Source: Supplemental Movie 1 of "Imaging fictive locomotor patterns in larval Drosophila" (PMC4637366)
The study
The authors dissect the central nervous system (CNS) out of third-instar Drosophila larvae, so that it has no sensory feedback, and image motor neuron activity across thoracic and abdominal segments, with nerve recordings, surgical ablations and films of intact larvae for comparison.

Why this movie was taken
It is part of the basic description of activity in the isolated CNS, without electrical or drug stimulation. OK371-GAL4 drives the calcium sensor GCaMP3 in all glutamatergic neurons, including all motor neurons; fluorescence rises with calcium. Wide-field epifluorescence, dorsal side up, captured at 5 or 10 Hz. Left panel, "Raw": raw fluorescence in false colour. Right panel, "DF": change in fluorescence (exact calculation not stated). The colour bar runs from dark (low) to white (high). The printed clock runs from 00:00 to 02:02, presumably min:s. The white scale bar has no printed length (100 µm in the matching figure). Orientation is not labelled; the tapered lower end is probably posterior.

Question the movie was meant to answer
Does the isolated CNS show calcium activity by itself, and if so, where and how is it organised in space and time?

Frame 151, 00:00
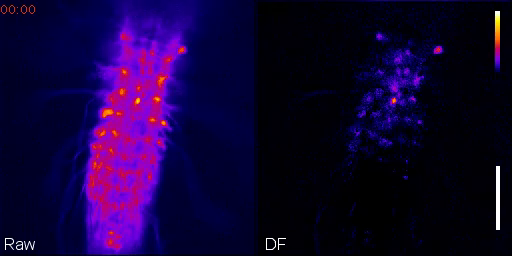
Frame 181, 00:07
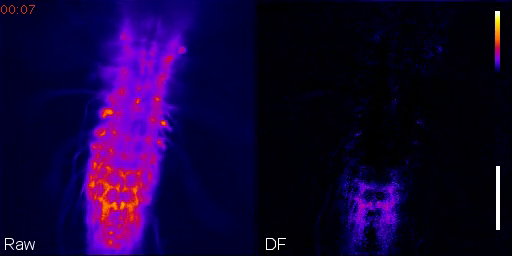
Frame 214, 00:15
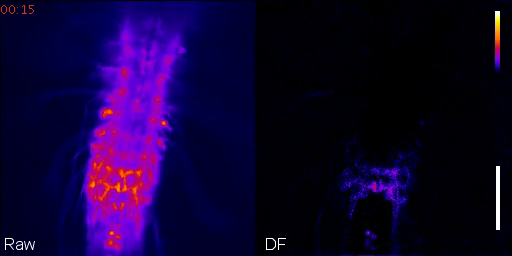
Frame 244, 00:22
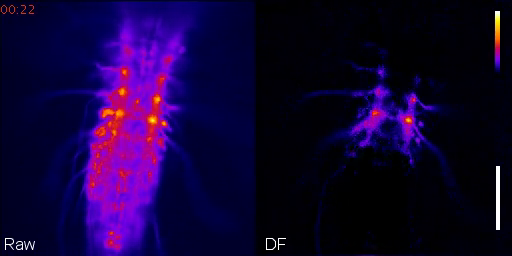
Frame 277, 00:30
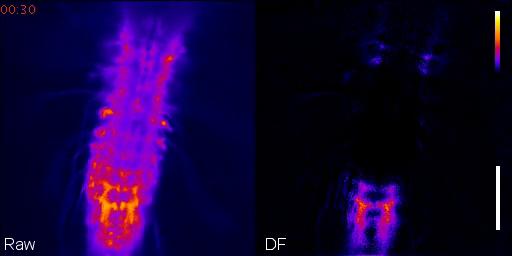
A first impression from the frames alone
The forward recording opens in the same broad anterior state that precedes backward waves, but no backward wave follows. In frame 151 the DF pattern (scattered paired cells, a bright anterior midline cell, one isolated cell at one anterior edge, a diffuse haze and one distant abdominal cell) closely matches frames 1022, 1024 and 1156 of the backward recording. It does not resemble the compact paired-neuropil anterior phase of the later forward waves (frames 251, 481, 586, 706). In the backward recording this state leads to a tailward wave. Here the posterior neuropil switches on within about two seconds, nearly together, and the kymograph shows no tailward stripe. A forward wave then starts, and it is the only atypical one. Inference: broad anterior recruitment may be an undecided or preparatory state from which either direction can follow, and the movie may have caught an aborted backward attempt or a direction switch. The earlier notes read frame 151 as the fading end of a previous event and did not link it to the backward state.

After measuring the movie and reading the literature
Front-end burst without a backward wave
One forward recording opens on the fading end of the front-of-cord burst that precedes three of five backward waves, but the tail end switches on instead and a forward wave follows: a kind of failed start already described.

A crawling larva sends muscle activity headward (forward) or tailward (backward), and its isolated nerve cord does the same. The first reader proposed that the forward clip opens in the state that precedes backward waves, yet goes forward. The causal half, an undecided or aborted state, cannot be tested: there is one event, and its beginning lies before the clip.

The descriptive half holds. The DF image at frame 151 correlates at up to 0.90 with the backward clip, and with none of five later forward waves above 0.30. The Raw panel agrees less sharply, 0.84 against 0.52. A cell at one anterior edge is bright at the opening and before three of five backward waves, and shows no peak in five of five forward waves. A midline cell is also bright, but it rises in every forward wave too, so it is not a private marker. The posterior end then switches on rear rows first, with no band crossing the middle of the cord. At none of five backward arrivals does the anterior cord look like frame 151, which speaks against the tail of a completed backward wave.

Several measurements limit the story. Two of five backward waves start without the full state. The first forward cycle has a smaller, shorter A8 episode and a double A7 peak, but its wave is not delayed: 87 frames from posterior onset to wave, against 90-96 in four later cycles. That removes my own suggestion that the burst holds up the next forward wave.

The paper already has the core of this. Synchronous anterior activity, the usual start of a backward wave, was followed by no wave in 12±15% of episodes. Fig. 1H, apparently the same cord, shows the pattern with the same bright cells and then the posterior switching on. Movie S3, from another cord, shows anterior then posterior activity, but not a following forward wave. In the passages I read, the authors do not mention the opening of Movie S1.

The nearest later paper, PMC12088524, treats anterior bursts as abortive backward waves, finds about a third of 247 bursts at transitions between motor programs, and describes see-sawing between the two ends.

So this is the end of one anterior burst of a known kind, followed by a forward wave. What remains unclaimed is the edge cell as a possible marker of that state, from one cord. A long recording following that cell, with a table of what comes next, would test it.

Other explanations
1. Fading end of an ordinary forward wave: about 1%. Against: 0 of 5 forward waves exceed r=0.30 or raise the edge cell. For: Raw r up to 0.52.
2. Tail of a completed backward wave, with the posterior signal its arrival: about 7%. Against: at 5 of 5 backward arrivals in A8 the match with frame 151 is about 0 (-0.02, -0.03), the midline cell is at most 0.343 (0.584 at 151) and the edge cell at most 0.245 (0.430); no mid-cord band; rear-first onset. For: the preceding seconds are hidden.
3. A common decision state from which either direction is chosen: about 6%. For: a similar pattern precedes both outcomes. Against: 2 of 5 backward waves and all later forward starts lack the full state. No causal test.
4. Splice, display or first-frame DF artefact: about 1%. Against: Raw shows the same match and the decay is smooth over tens of frames.

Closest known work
Nearest: PMC12088524 (passages opened). Anterior bursts are treated as abortive backward waves that resemble backward initiation; 32.6±8.5% of 247 anterior and posterior bursts (15 preparations) occur at transitions between motor programs; transition matrices and "see-sawing" of anterior and posterior bursts are given. Same phenomenon. Left over here: only the pattern match at the level of single cells, in one event. I did not open its matrices to read the anterior-burst-to-forward entry.
PMC4637366 (source; passages and figures opened): same state, same failure, and Fig. 1H shows anterior then posterior activity; it does not follow it to a forward wave.
PMC9018013 (passages opened): posterior bursts as "aborted waves", close to the stuttering A8 episode; not the anterior state.
PMC4918770 (passages opened): thoracic regions peak at both initiation and termination of backward waves, a caution against calling such activity purely preparatory.
PMC6097840 (not opened, abstract only): descending neurons that activate backward and inhibit forward crawling; a possible mechanism, untested here.

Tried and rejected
"Burst delays the next forward wave", which I had suggested: rejected, 87 frames against 90-96. "State is required for backward waves": rejected, 3 of 5. Late-forward-wave reading: rejected, 0 of 5. Completed-backward-wave reading: disfavoured, 0 of 5 arrivals match. First-frame DF artefact: rejected with Raw. Midline cell as an exclusive marker: rejected, it peaks in 5 of 5 forward waves. Not possible: matching Fig. 1G or 1H to movie frames pixel by pixel, seeing before clock 00:00, or finding the edge cell in another cord.

